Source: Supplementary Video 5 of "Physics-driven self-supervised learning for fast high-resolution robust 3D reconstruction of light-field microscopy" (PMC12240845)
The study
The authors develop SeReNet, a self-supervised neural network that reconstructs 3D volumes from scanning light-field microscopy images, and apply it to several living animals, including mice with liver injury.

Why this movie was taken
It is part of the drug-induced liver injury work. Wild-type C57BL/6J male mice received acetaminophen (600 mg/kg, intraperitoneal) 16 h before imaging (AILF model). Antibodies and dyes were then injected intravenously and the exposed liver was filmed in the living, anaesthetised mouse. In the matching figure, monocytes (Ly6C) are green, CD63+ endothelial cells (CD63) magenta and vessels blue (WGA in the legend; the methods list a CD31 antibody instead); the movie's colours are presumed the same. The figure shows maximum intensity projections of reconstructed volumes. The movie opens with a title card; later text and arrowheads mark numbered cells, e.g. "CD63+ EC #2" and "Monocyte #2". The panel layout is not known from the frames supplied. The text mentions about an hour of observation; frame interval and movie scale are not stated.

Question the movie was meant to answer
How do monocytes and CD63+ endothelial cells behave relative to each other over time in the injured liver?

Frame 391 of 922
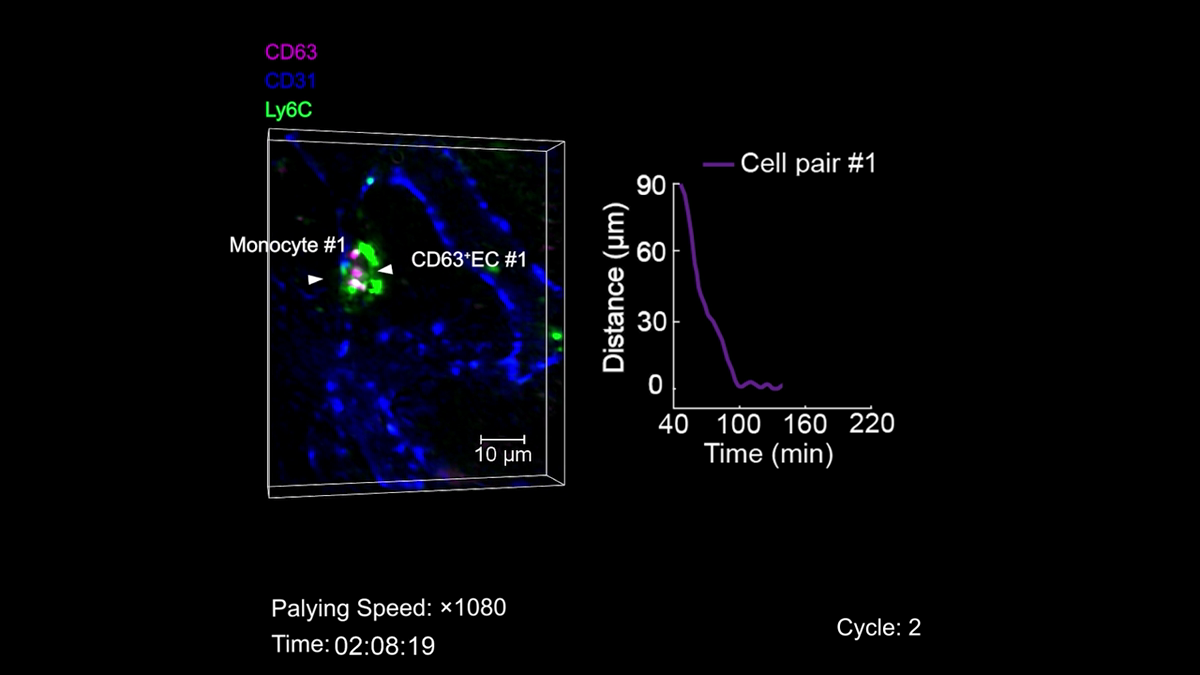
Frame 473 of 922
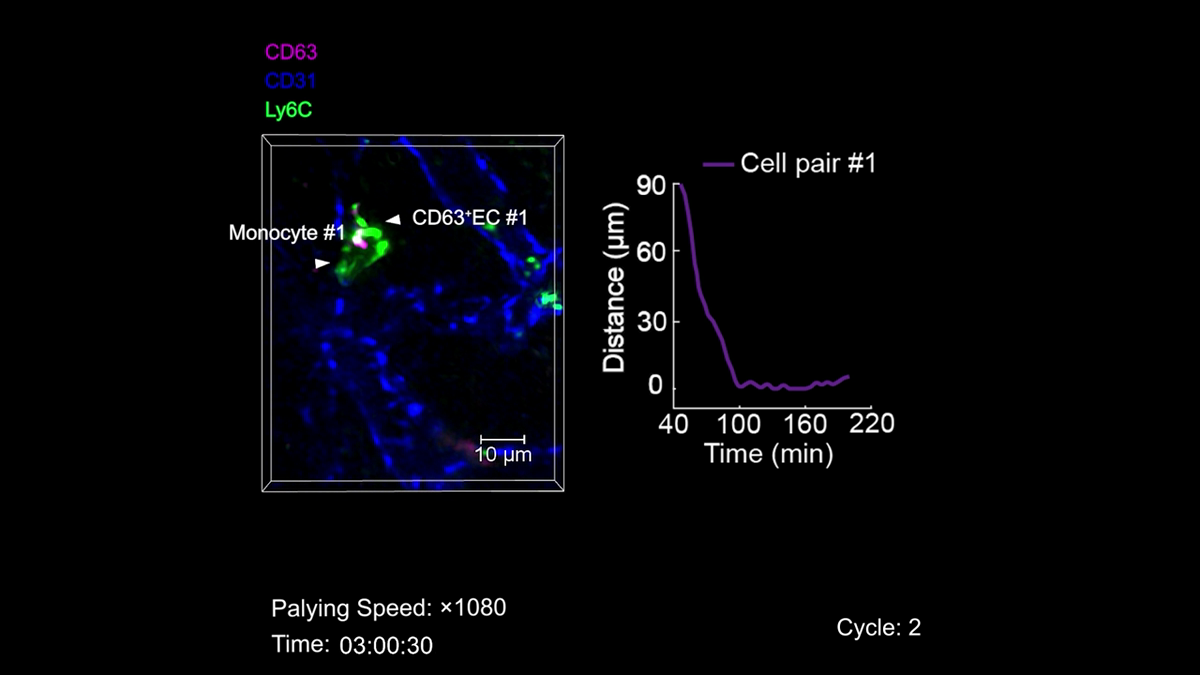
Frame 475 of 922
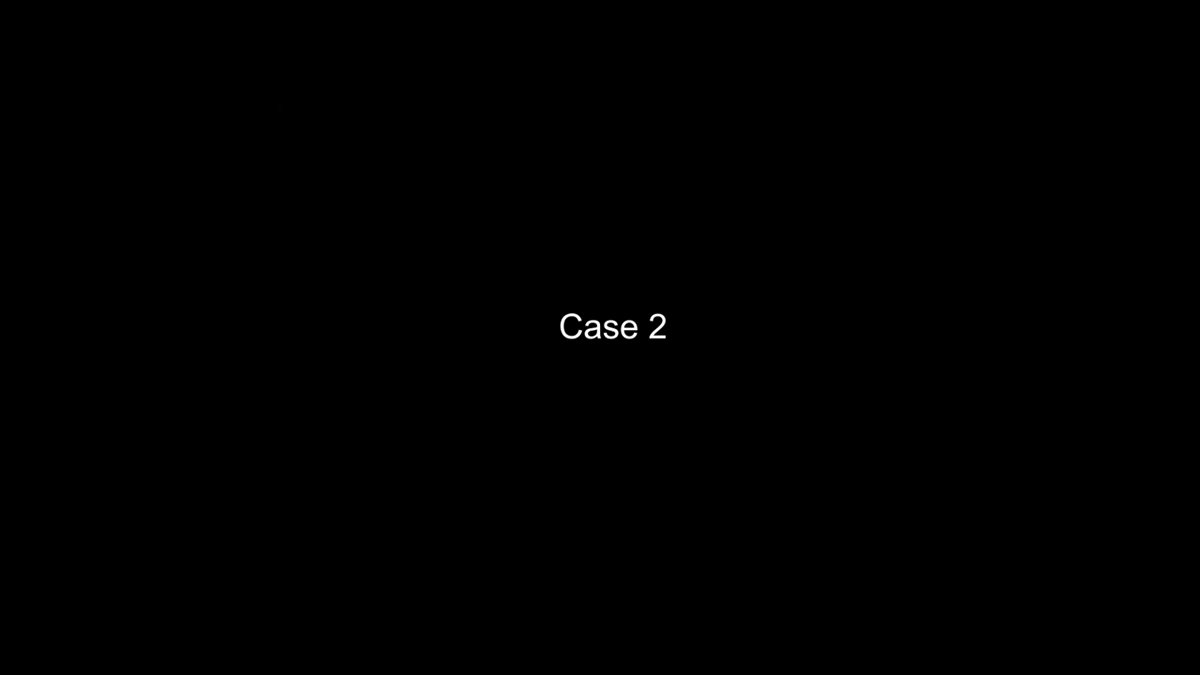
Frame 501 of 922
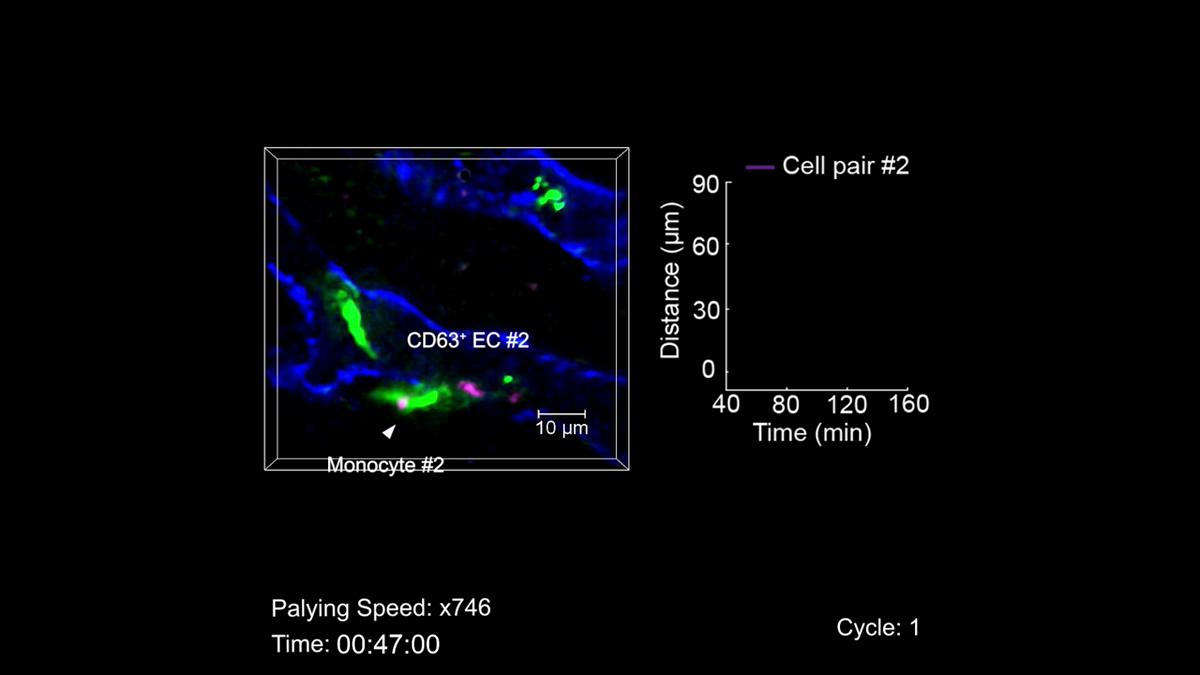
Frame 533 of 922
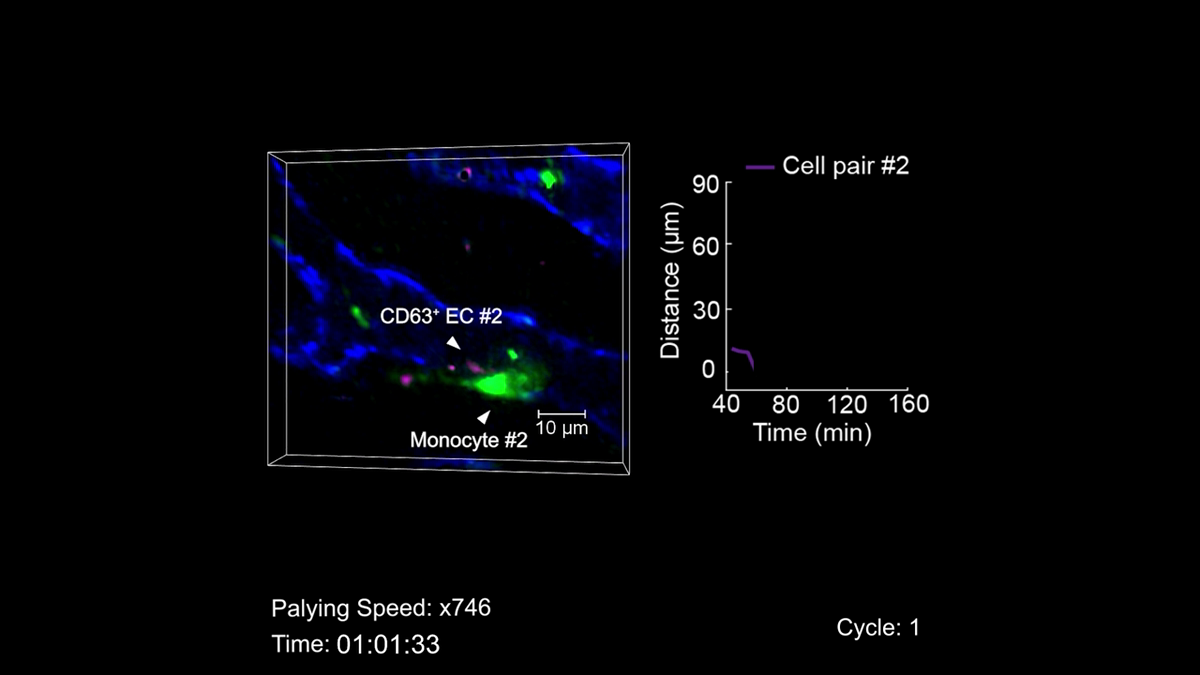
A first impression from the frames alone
Separate CD63 spots are encircled by monocyte #1, then merge into one compact patch as the monocyte contracts. Frames: CD63 is still two or three spots at 1 h 33 min to 2 h 11 min, with Ly6C lobes on several sides by 2 h 08 min. By 2 h 29 min one large, pale CD63/Ly6C patch sits inside a compact monocyte. The site stays at about the same distance from the Ly6C bead at the bend, so the tissue anchor has not moved. In case 2 the CD63 streak keeps its shape while a monocyte passes over it. Inference: here the monocyte may gather, clamp or nibble (trogocytose) CD63-bearing membrane or adherent platelets, rather than only rest on the wall. Earlier notes preferred simple covering, which does not by itself explain why the spots look merged.

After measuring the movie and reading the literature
CD63 spots blur together briefly, then separate again
Beside one adhering monocyte in an injured mouse liver, CD63 spots look fused for about five minutes and then separate again at nearly their old spacing; similar short fusions occur earlier, once before the monocyte arrives, so the movie does not show the monocyte gathering or eating them.

The test that would decide this, spot distances in the raw 3D volumes, cannot be run from a rendered movie. What follows concerns one event in one of two cell pairs; the second cycle is a replay, and Video 4 has no CD63.

In the acetaminophen-injured liver, monocyte #1 settles on a small column of CD63 spots. At 120-132 min Ly6C lobes lie on several sides of them in projection. Fig. 4j shows a ring-like monocyte outline with CD63 at its edge, so encirclement may be a labelled cell outline lying over the cluster (inference).

At 143-148 min the main spots appear as one oval patch. It does not last. By 163-166 min peaks stand at y -20, -4/-3 and +7/+11 px, against -20, -1 and +9/10 before. Nor is fusion special to that moment: the main pair is unresolved at frames 289-293, 339-345 and 365-369 and splits again each time. The first is at 57-59 min, before the monocyte arrives. A claim that the monocyte gathers or nibbles CD63 therefore lacks support.

I favour a temporary loss of resolution in the display, about 70%. The patch follows a whole-field shift, as do unresolved spots after 3 of 4 such shifts. Its core is clipped, red haze increases around it, and the bead and a distant smear change brightness near the same time.

Several measurements go against a simple optical account. The bend bead and vessel texture do not broaden, so there is no general blur. One shift had no fusion after it, and two fusions had no shift. Bead and smear brightness match between separate-spot frames and patch frames. Unresolved frames rise from 3/30 before frame 335 to 27/70 after, and at 463-473 the lower pair is again one blob. Clipping and the bright monocyte could cause this, but so could real, reversible crowding; I give that about 20%. Axial movement is inferred, not seen.

Uptake is least likely: the cluster remains 92-103 px from the bead, and no CD63 is seen leaving. Displayed CD63 is higher late than before contact (38 against 22), but it swings with movement and clipping. Pale colour is not evidence of mixing, since the brightest CD63 pixels are already pale before contact.

In pair 2 the CD63 spots look distinct in sampled frames and in Fig. 4k. The paper reports adhesion and back-and-forth movement, not merging, in the passages read. The nearest opened paper, PMC11040347, links CD63+ endothelium with monocytes in this injury, without this event.

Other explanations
(a) Reversible local crowding or reshaping of CD63 membrane, or adherent platelets, during contact: about 20%. For: unresolved frames are commoner after the monocyte arrives (27/70 against 3/30), and bead and vessels do not broaden. Against: a fusion before contact, return of spacing at 447-451, clipping, coincident shift. (b) Trogocytosis or uptake: about 4%. For: contact, and displayed CD63 higher afterwards (38 against 22). Against: the spots stay 92-103 px from the bead, and no CD63 is seen leaving with the cell; no acid or platelet marker. (c) Ly6C leakage as the whole cause: about 2%; Ly6C-only pixels carry red 22-33 outside the event. (d) Rotation alone: about 4%; spots are separated mainly vertically while box height changes only from 356 to 362 px. Pale colour does not prove mixing: before contact, pixels with R at least 240 already have G 190.

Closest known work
PMC11040347, opened (passages): CD63+ endothelial cells and monocytes in acetaminophen injury, with live images of CD63+ cells and an adhesion gene programme; no CD63 merging or transfer in the passages read. PMC12240845, the source, opened in passages: adhesion of these same cells, no merging. Not opened, search openings only: PMC9358840 (neutrophil trogocytosis during transendothelial migration), PMC12716991 (macrophage trogocytosis of antibody-coated targets), PMC9326535 (Fc-receptor trogocytosis). What is left as new: only a brief, reversible fused appearance in one cell pair, which I do not credit as biology.

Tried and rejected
First tracker lost the spot from a bad start position, redone. My first account leaned on whole-field defocus: tested with bead width and vessel autocorrelation and not supported. Shift as the sole cause: fails for two fusions. Summed red as conserved CD63: too affected by clipping and movement. The valley measure also falls when both spots are saturated, so its unresolved counts are not true distances. Searches for trogocytosis or platelet precedents found no match. Not possible here: raw z, CD41, acid-sensitive label.

